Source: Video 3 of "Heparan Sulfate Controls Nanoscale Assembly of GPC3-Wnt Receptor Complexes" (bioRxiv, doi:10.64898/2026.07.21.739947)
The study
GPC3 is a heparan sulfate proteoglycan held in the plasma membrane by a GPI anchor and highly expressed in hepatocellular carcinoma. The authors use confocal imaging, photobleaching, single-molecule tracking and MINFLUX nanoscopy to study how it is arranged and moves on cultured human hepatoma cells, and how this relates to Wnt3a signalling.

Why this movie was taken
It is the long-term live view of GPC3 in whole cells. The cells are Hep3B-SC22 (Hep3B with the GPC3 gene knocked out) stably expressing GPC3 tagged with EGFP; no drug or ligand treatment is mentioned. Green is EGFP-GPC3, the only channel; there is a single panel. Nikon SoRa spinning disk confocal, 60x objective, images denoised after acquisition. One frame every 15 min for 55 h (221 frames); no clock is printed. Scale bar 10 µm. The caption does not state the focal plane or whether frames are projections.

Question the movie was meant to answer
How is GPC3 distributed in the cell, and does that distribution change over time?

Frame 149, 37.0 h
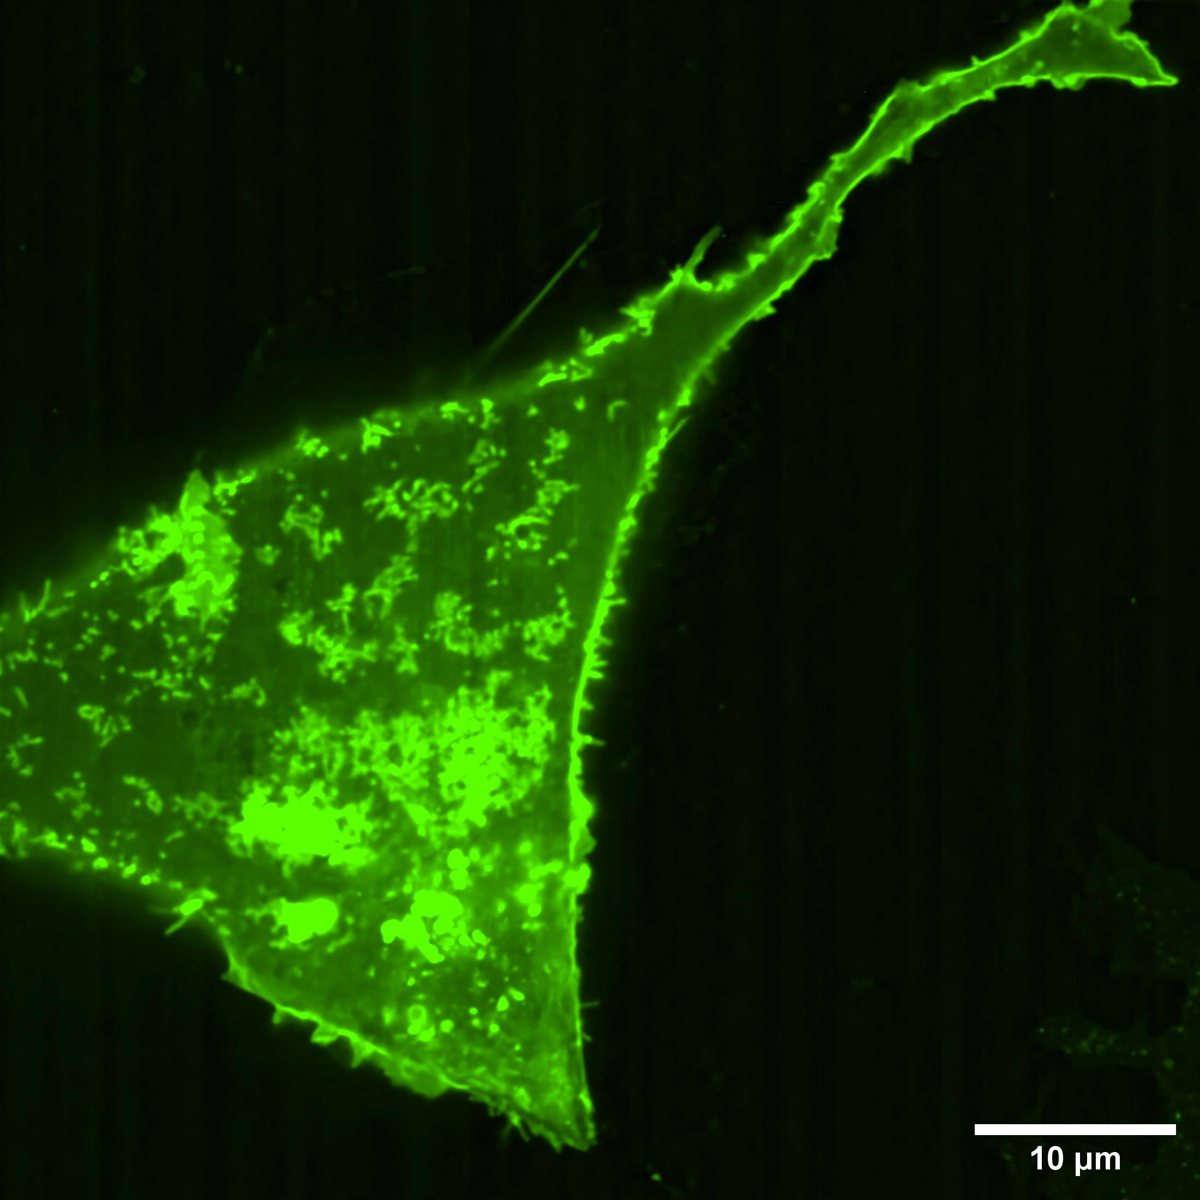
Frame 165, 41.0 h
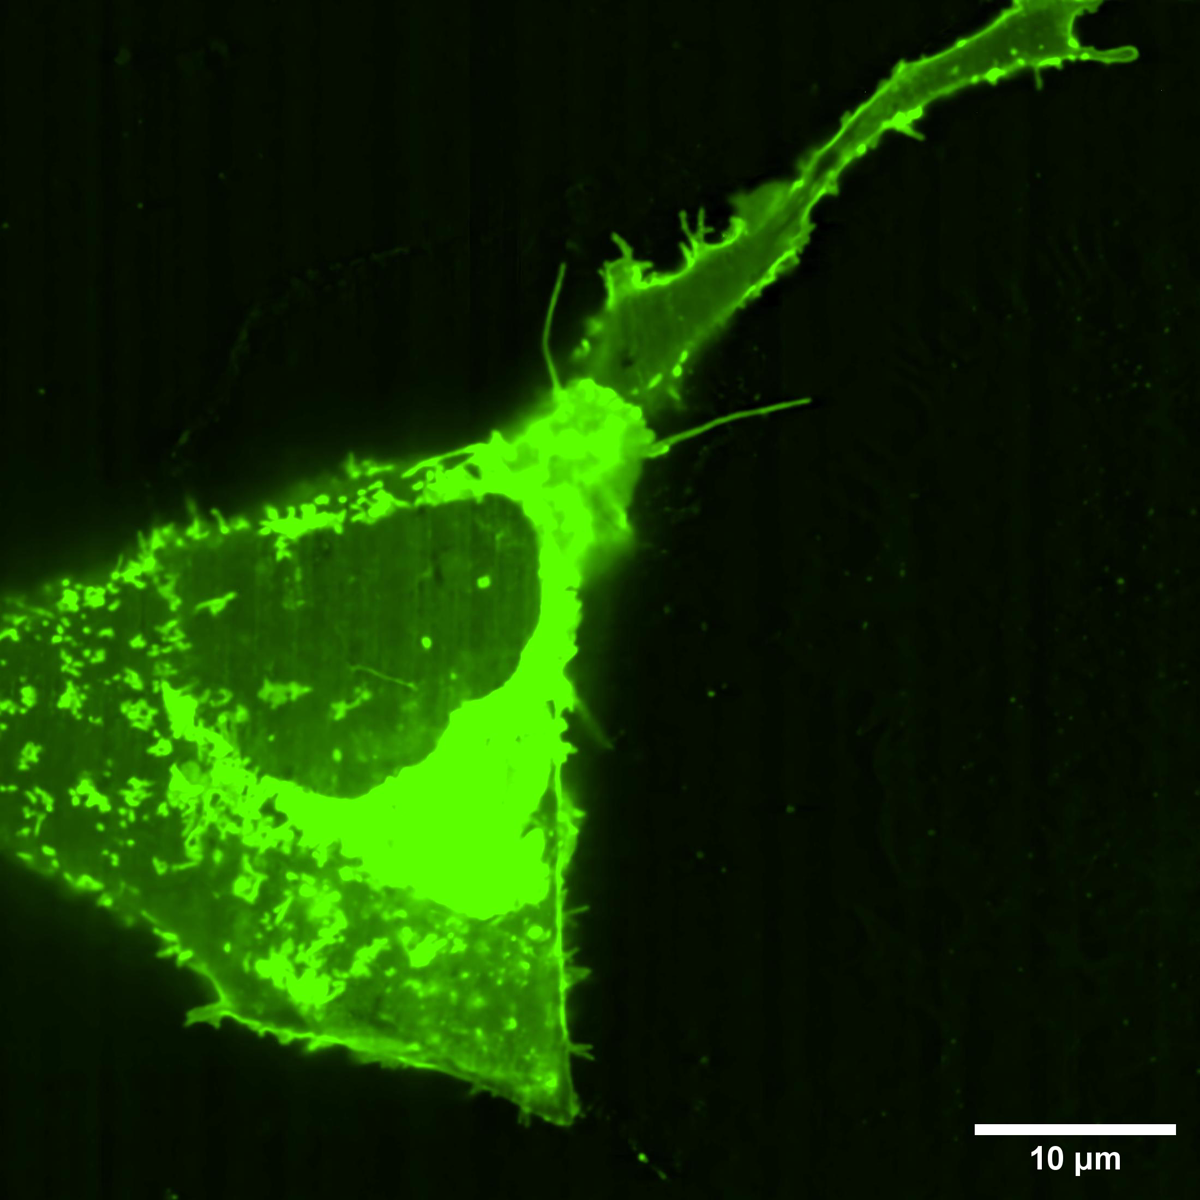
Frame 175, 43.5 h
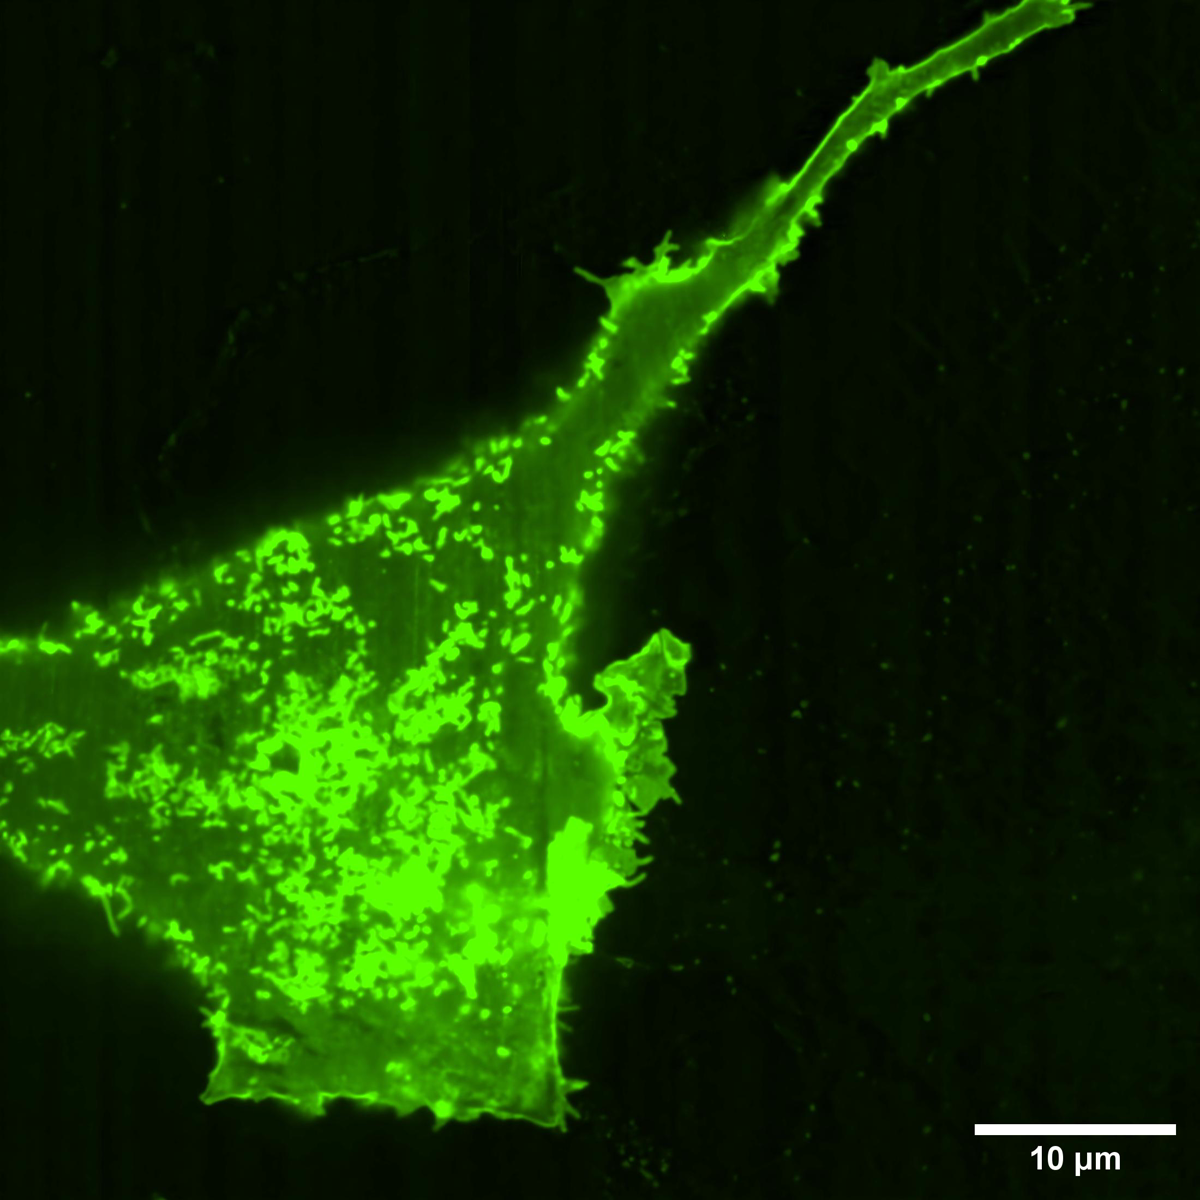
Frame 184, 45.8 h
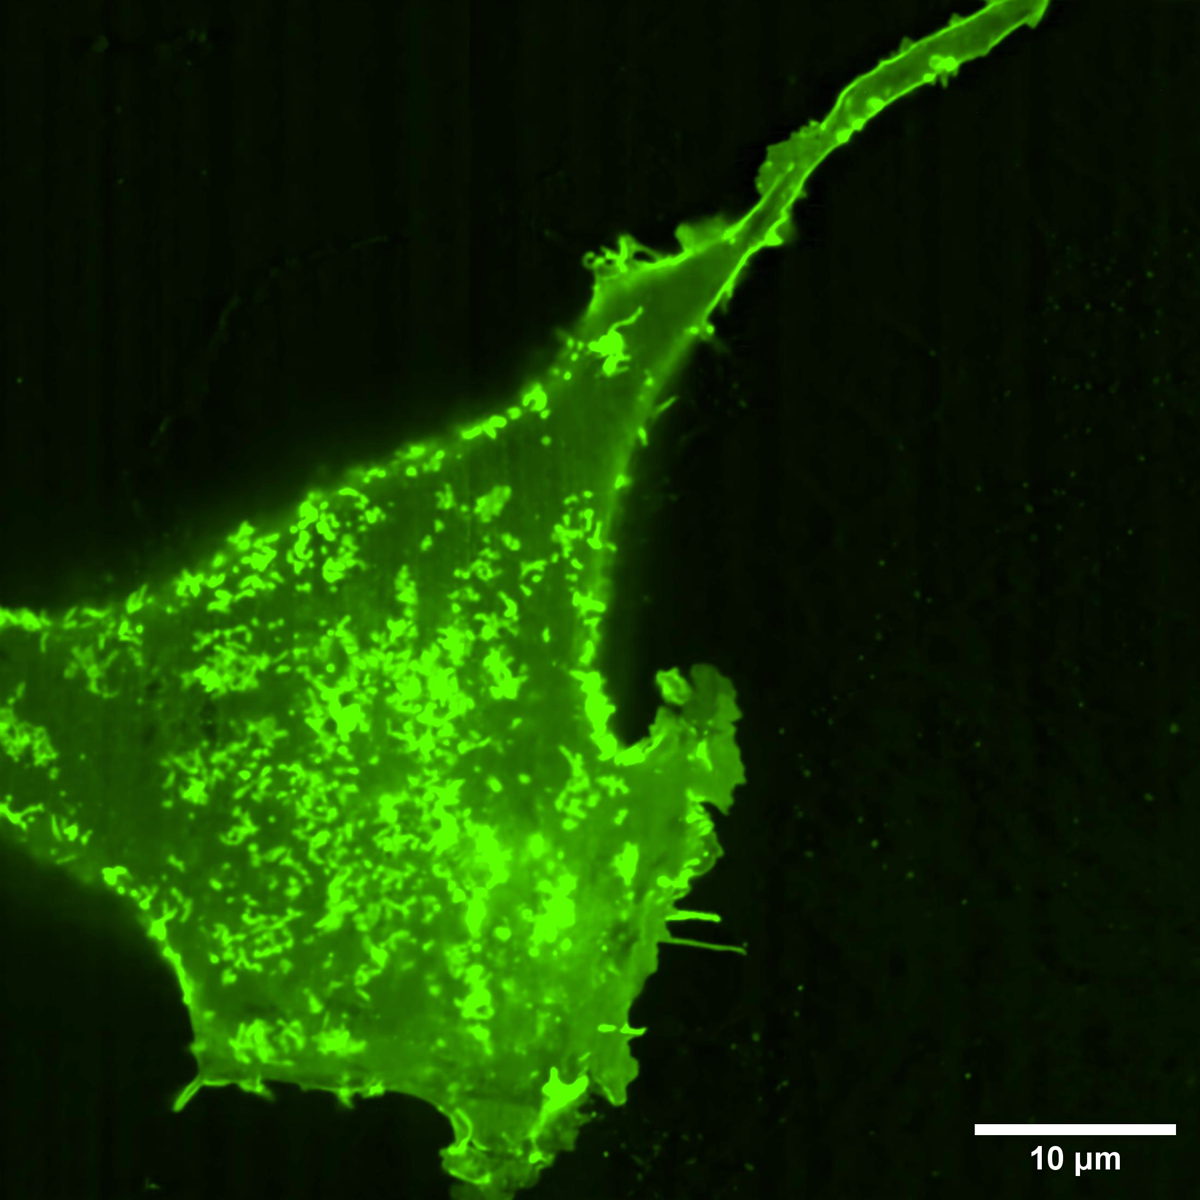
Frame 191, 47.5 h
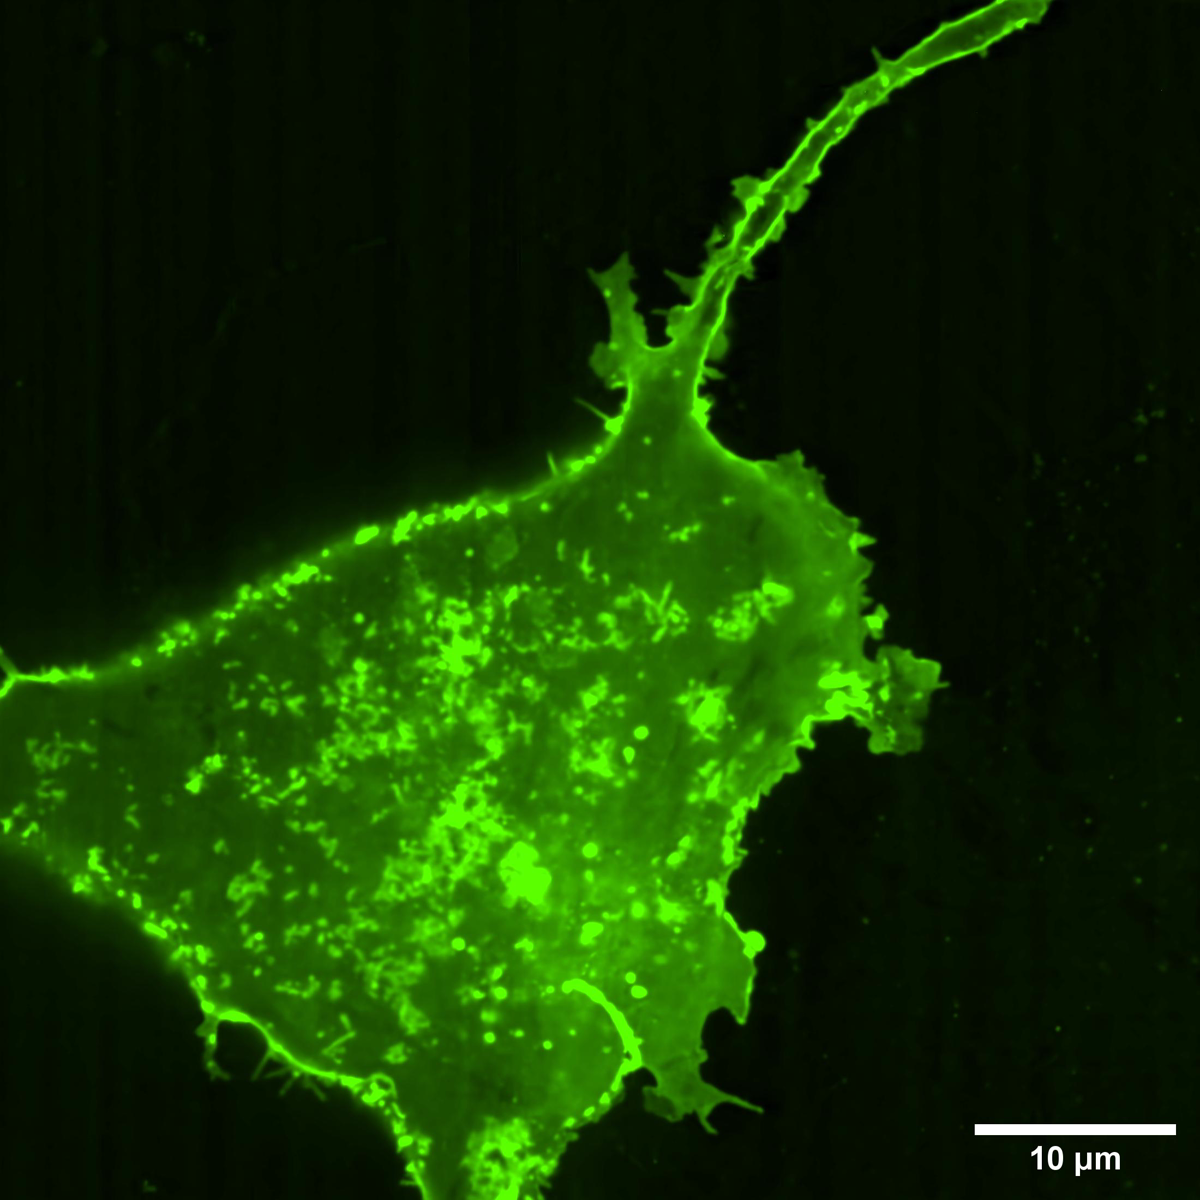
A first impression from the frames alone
The new process regrows along the route of the tail abandoned about 16 hours earlier. Seen: the tail withdraws at 18.8 h leaving a branched fibre trail toward one corner of the field; the long fibre there later breaks into dotted GPC3-positive remnants (by 26.2 h). At 34.2-34.8 h the process shoots along that dotted line and then occupies nearly the old tail's course for many hours. The cell's curved lower arm also re-forms near its earlier place at 22.0-25.0 h. Established: migrating cells can follow matrix or membrane trails left by themselves or others. Inference: deposited membrane, matrix or adhesion remnants act as spatial memory outlasting rounding. With one cell and one process, coincidence or a feature already in the substrate remains possible.

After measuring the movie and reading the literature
Regrown cell arm retraces its lost tail's track
In one liver cancer cell, the only long tail it lost left a row of GPC3-marked specks, and about 15.5 hours later a new arm grew out over them; whether the specks steered the arm was not tested.

What cannot be tested comes first. This is 1 arm in 1 cell; the ground before the first tail is never seen, no trail was removed, and the other three movies last seconds to minutes. Cause is therefore inferred.

What is seen: a hepatoma cell keeps a long tail for 18.5 h, then rounds within one 15-min frame, leaving branched retraction fibres in the tail's outline. It stays round about 2 h, blebs and respreads. This looks like mitosis, but no nucleus is marked and no second daughter is identified. Respreading refills the old outline, about 90% inside it, as is known for retraction fibres (PMC7614879).

Tail fibres then break into specks. The last long fibre detaches at its far end and shortens away, not seen at frame 107, leaving 34-47 specks in the tail's path against 0-2 beside it. At 34.25 h, about 15.5 h after the tail was lost, an arm starts from the corner where that fibre had been and goes from 2.8 to 17.3 µm in 30 min. It lies 87-96% inside the old footprint at frames 139-141, and unrotated overlap is best in 6 of 6 frames of this arm, steeply on one side, shallowly on the other. Its midline is 0.65-0.83 µm from the trail's.

What speaks against guidance: the trail is nearly straight, so an arm growing straight from that corner would also match within about a micron. Specks fell to 24-25 just before regrowth. Of three trails, only the tail's was retraced by an arm; one was never re-entered and one only during later broad spreading. The tip leaves the trail at 37 h, and late spreading prefers new ground slightly (0.228 vs 0.19). I put remnants as a main cause at about 45%, with corner polarity, an older substrate feature and an off-field attachment as live rivals.

Afterwards, speck area in ground swept and vacated falls from about 7-8% to 0.5-2.2%, while one unswept trail stays visible to 55 h. Some of that fall may be focus; uptake, fusion and displacement are open.

The paper's Fig. 5D shows tail and arm but skips rounding and regrowth, and the passages found do not discuss it. Cells steered by their own long-lived footprints are published (PMC8257581). What remains is one clear, uncontrolled case of late retracing after visible fibres were gone. Erasing some trails by laser and scoring many arms would test it.

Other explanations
1. Corner position and polarity alone, about 25%. For: the corner stays at the trail's near end from about frame 95 to 137; a protrusion from it would head up-right anyway. The right edge points at 59 degrees, but a corner has two edges, so the 38 degree trail heading could simply lie between them; I no longer count that bend as evidence for guidance. Thin extensions in this region at frames 134-138 point between -9 and 72 degrees, not only along the trail. Against: no measured fact excludes it; the 0.65-0.83 µm match is also near what a straight arm would give.
2. Older substrate feature that set both tails, about 15%. For: the tail already covered the ground in frame 1. Against: nothing else visible there in this channel. Cannot be excluded.
3. Off-field cell or attachment attracting both tails, about 15%. Both run off the field, so neither end is seen; the arm later becomes straighter and shifts 1.6 µm, as a taut line would.
4. A fibre too thin to see remained after frame 104. Not seen at gain 7 but not excluded; frames 105-106 and several later ones were not viewed at that gain.
5. Artefact: trail shift 0.23 µm, no near-identical consecutive frames flagged. Rejected.
6. Speck loss under the arm as focus change or bleaching: part of the fall in spots (43 to 25) came before the arm arrived, so some loss may be focus. The unswept trail persisting argues against this being all of it. Displacement, fusion and uptake cannot be separated.

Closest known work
Nearest opened: PMC8257581 (d'Alessandro 2021): MDCK, Caco2 and some RPE1 cells leave long-lived footprints, with fibronectin and laminin, that steer later paths; followed 48-96 h with conditioned-substrate controls. Same: going back over visited ground. Differs: whole-cell movement, MDCK division blocked by mitomycin C in the main assay. 
PMC7614879 (Ganguli 2023, opened): retraction fibres give a memory of shape and daughters respread into the mother's footprint. Covers the respreading here. Differs: acts just after mitosis through attached fibres; our arm starts about 13.5 h after respreading began, with no visible fibre.
PMC10165398 (opened): fibre tips stay in place in mitotic rounding, slide in enzymatic detachment. No late regrowth in the passages read.
Abstract openings only: PMC4931277, PMC8956187, PMC9023195 and PMC12365025 (migrasomes taken up by surrounding cells).
Left as new: one case of late retracing after visible fibres were gone, and a possible loss of the specks under the arm.

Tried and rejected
Fixed-reference drift registration failed (correlation about 0 by frame 124); step-to-step registration used.
A general preference for old footprint: fails late, 0.19 in vs 0.228 out.
Dots as the long fibre broken in place: rejected, it shortens from its far end.
Completed division: not shown.
The 59 to 38 degree bend and the sub-micron match as proof of guidance: withdrawn on review, since a straight arm from the same corner would do nearly as well.
Not run: a chance test over random paths, since one arm gives no sample.
The unswept trail's spot fraction varies with focus and exposed area, so it shows persistence only.

